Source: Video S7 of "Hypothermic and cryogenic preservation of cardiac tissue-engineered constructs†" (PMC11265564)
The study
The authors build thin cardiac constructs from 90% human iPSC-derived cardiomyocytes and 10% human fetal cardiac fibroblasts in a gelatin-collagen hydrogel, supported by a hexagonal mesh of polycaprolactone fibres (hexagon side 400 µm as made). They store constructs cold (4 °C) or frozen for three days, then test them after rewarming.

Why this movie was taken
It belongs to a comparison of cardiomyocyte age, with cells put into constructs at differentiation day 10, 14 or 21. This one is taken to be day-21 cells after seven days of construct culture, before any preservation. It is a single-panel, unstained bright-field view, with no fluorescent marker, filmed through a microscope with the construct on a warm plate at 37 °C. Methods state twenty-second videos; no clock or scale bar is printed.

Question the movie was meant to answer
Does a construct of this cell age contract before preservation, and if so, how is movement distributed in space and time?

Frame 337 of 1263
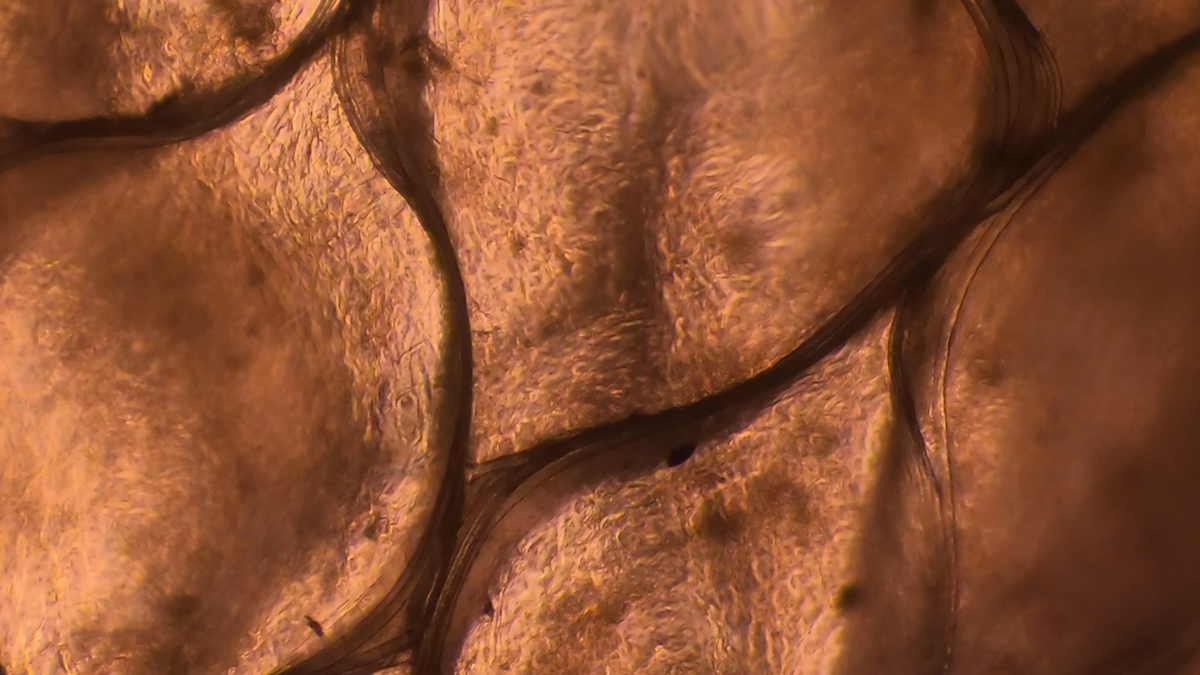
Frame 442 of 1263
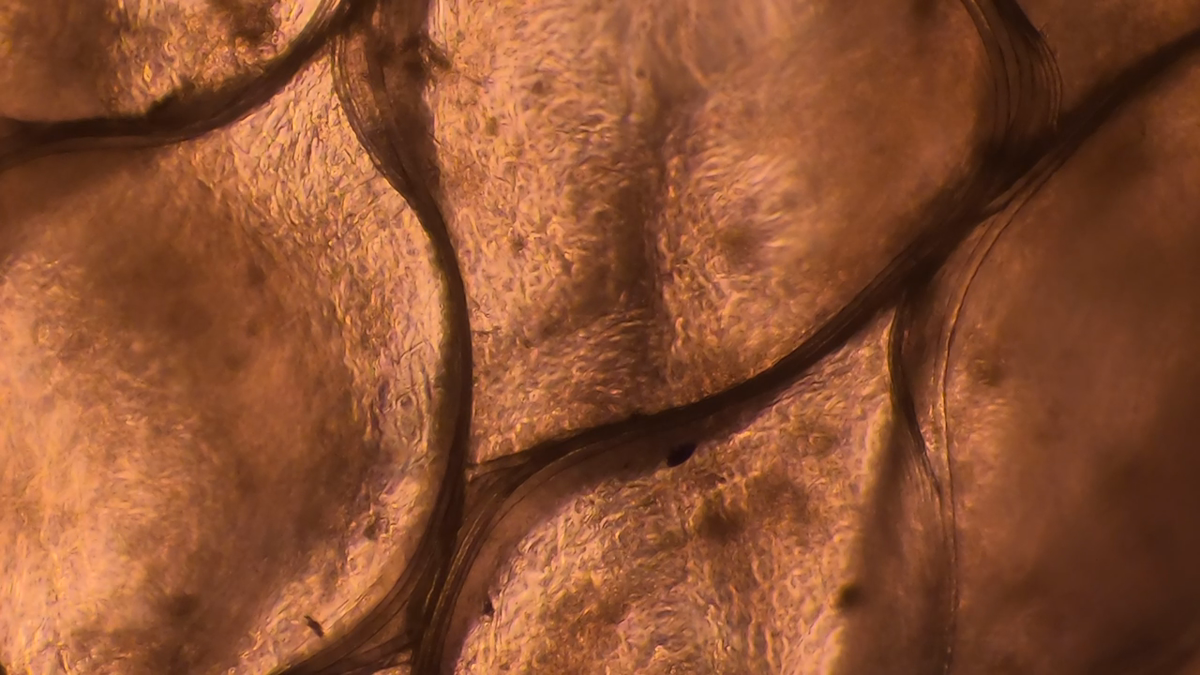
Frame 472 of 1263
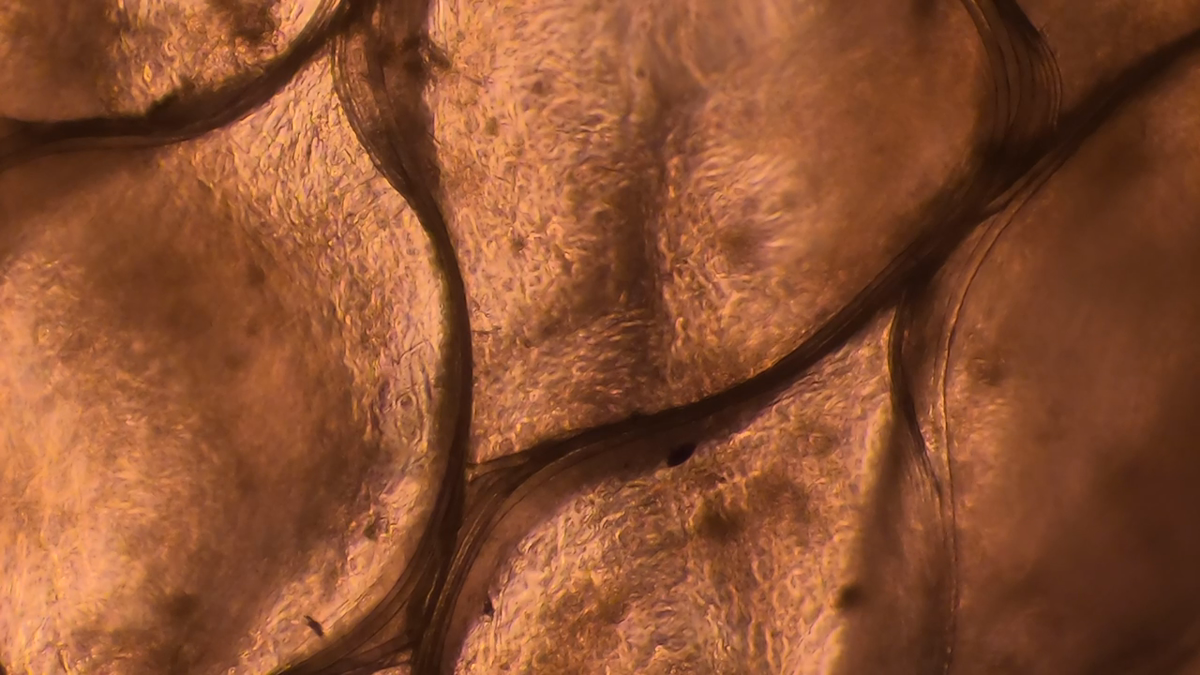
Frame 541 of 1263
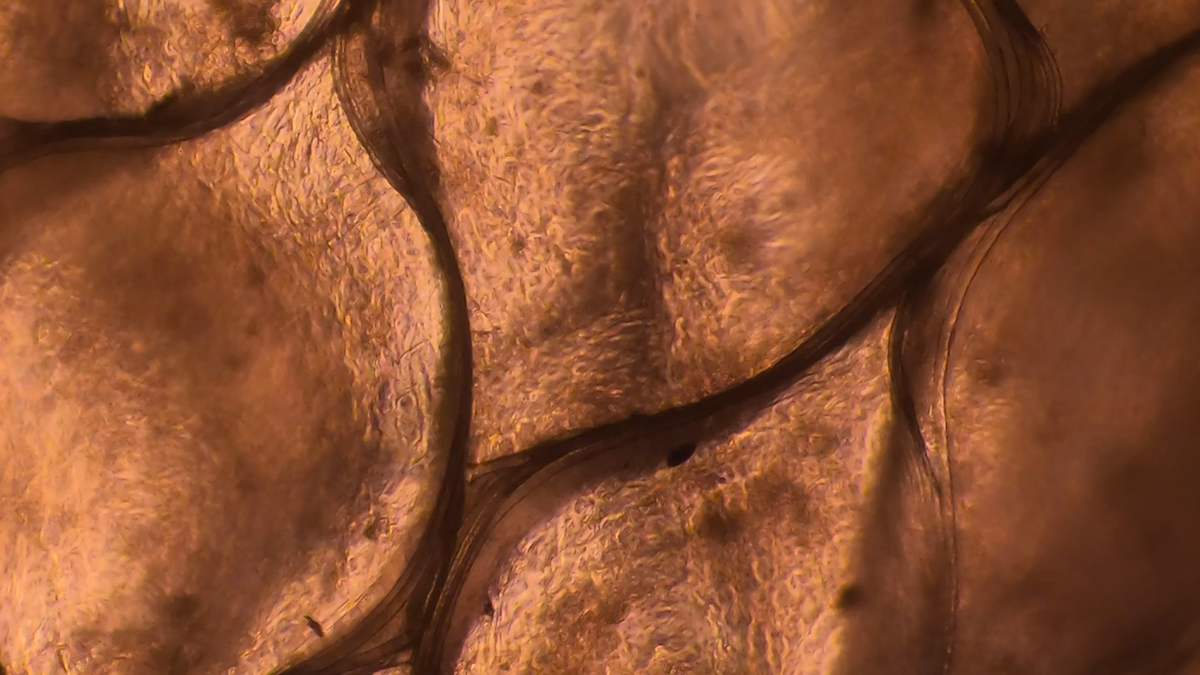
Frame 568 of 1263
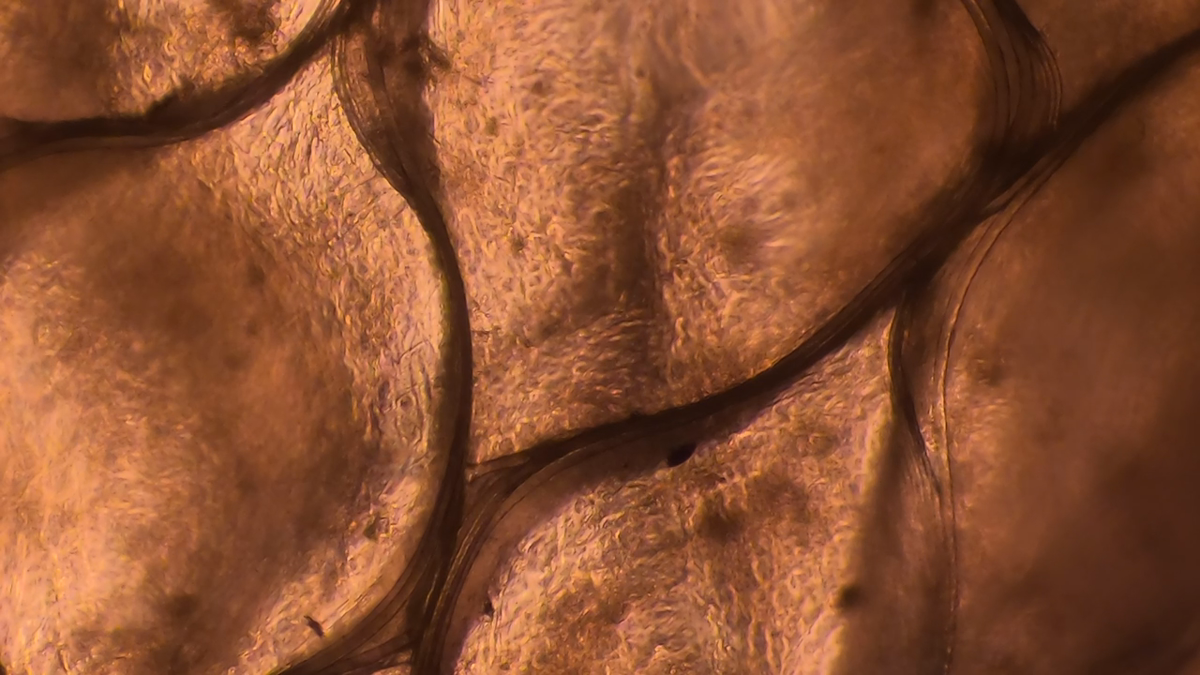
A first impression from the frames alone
The two 'independent' pacemakers may weakly influence each other: a late patch beat goes with a lengthened spot cycle and a repeated delay. The notes treat the patch and spot as independent, but their logged times hint at an interaction. Three times the patch peaks late in the spot's cycle (frames 292, 652, 1075). Each time the spot fires 18 frames later (310, 670, 1093), about 0.3 s on the assumed clip length. The spot cycles containing those beats last 81, 78 and 75 frames, including the two longest of the movie. Cycles with a patch beat in their first half last 60-75 frames, and cycles with none last 69-75. Known biology: weakly coupled oscillators have phase-dependent effects on each other without locking. Inference: faint electrotonic current through intervening cells, or stretch carried by the gel acting on mechanosensitive channels, delays the spot. Cautions: this is post hoc, rests on three events, and the logged times appear to be sampled every three frames. Long cycles are also somewhat more likely to contain a late patch beat.

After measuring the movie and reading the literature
One beating site may retime another
In one film of engineered heart tissue, a small beating spot had a short cycle in 4 of 4 cycles with an early beat of a distant larger patch and a long one in 4 of 4 with a late beat, but this is one pair of sites in one short film and could still be chance.

Engineered heart tissue that has not fused into one beating sheet can hold several small pacemakers. The first reader asked whether two of them in this film, a large patch in the left pore and a small spot in the lower pore, truly ignore each other. The decisive tests, full-rate tracking and pacing or silencing the patch, could not be run, and the one other movie that could be tested did not repeat the effect.

Tracking found both sites and two more independent ones, with mean cycles of 95, 71, 66 and 60 frames. Three of 16 spot cycles contain a patch beat about three quarters through, and they last 79, 80 and 75 frames against a mean of 71. The claimed identical delay fails: onset delays are 20.0, 22.8 and 18.8 frames.

A broader pattern appeared. Of 12 cycles containing a patch beat, 4 of 4 with an early beat were short and 4 of 4 with a late beat were long; the other four were near the mean. Patch phase explains 79% of the variance. Shuffled and shifted trains match this in about 0.2% and 1.5% of trials, and each half of the record predicts the other. Without the three flagged cycles the dependence weakens (p 0.037) but still predicts them as long. Length bias alone is unlikely.

Coupling is not shown. Searching 12 ordered pairs raises p to 0.02-0.06. The intervals also relate to patch phase at a two-cycle offset (p 0.050), though not at one cycle. A neighbour about 91 px from the spot shows no detectable effect, but a 3% effect would usually be missed. No patch-locked movement reaches the spot. The slow-frozen construct gives 0 of 166 pairs at p<=0.005, with about half power per pair. The periods stand near 4:3, which reduces independent sampling.

The sign matters. Human stem-cell cardiomyocytes given depolarising pulses lengthen their cycle for early pulses and shorten it for late ones. Here the order is reversed, so the suggested faint current is unlikely if depolarising. Stretch or electrical loading remains untested. I put chance at about 55% and weak coupling at about 35%.

The passages and figures read report no inter-site timing. The paper calls Video S7 wholly synchronous, which this film is not, while the file in the S6 position has one dominant rhythm; they may be exchanged. Phase resetting, mechanical synchronisation and intermittent graft entrainment are known, so this would be a new case of a known kind.

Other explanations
1. Chance: about 55%. For: 12 informative cycles, post hoc pair, family-wise p 0.02-0.06, offset -2 p 0.050, no repeat in s004. Against: held-out prediction.
2. Length bias (long cycles catch late beats) as sole cause: about 3%. Surrogates recompute phase and rarely match, p 0.002-0.015.
3. Optical crosstalk or whole-field motion: about 3%. The patch-triggered spot trace is flat, but from only 3 events, within +/-7 against a peak of 57; no local displacement.
4. Clock or sampling fault: under 2%. Other sites keep SD 1.8-1.9 frames; five onset definitions agree.
5. Electrotonic depolarising coupling: low; sign opposite to the measured curves, near neighbour without detectable effect.
6. Mechanical coupling through the gel: no displacement found at the spot, but motion below about 0.03 px or out of plane is not excluded. Untested.

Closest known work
Nearest: PMC12900431 (opened), phase response curves of human iPSC-cardiomyocyte spheroids and modulated parasystole. Same: an outside beat shifts a pacemaker according to phase. Differs: imposed depolarising stimuli and the opposite sign. What is left as new, if real: a spontaneous, unlocked pair inside one construct with an advance-early, delay-late pattern.
PMC12477673 (opened): intermittent entrainment of engineered tissue to a host heart, without evident gap junctions, tested by circular statistics. Differs: host and graft, locking.
PMC8313529 (opened): two cardiac spheroids synchronise mechanically under compression. Differs: locking, shared probe.
PMC3123623 (opened): cardiomyocytes joined by fibroblasts gain and lose synchrony. Differs: adjacent cells, 60-90 um.
PMC5797104 (opened): theory of mechanical entrainment; cites mechanical pacing beyond 100 um and synchrony through fibroblasts to 300 um. The distance here is roughly 450-500 um (inferred from the 400 um mesh).

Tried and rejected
Exact equal delays: rejected (18.8-22.8 frames). Third candidate at (315,435): slow drift, not a beat. Spot timed by the nearer neighbour or top site: not supported (p 0.34, 0.14); a circular-shift p of 0.031 for spot on neighbour had R2 of only 0.16 and shuffle p 0.31. Reverse effect, spot on patch: none. Gel displacement at the spot: not detected. Whole-record analysis of s004: fast beats at start and end occur at all sites at once, consistent with a playback speed change, so only the middle was used. s013 hits (5 of 30) set aside because shared motion and sparse sampling can create false phase dependence.

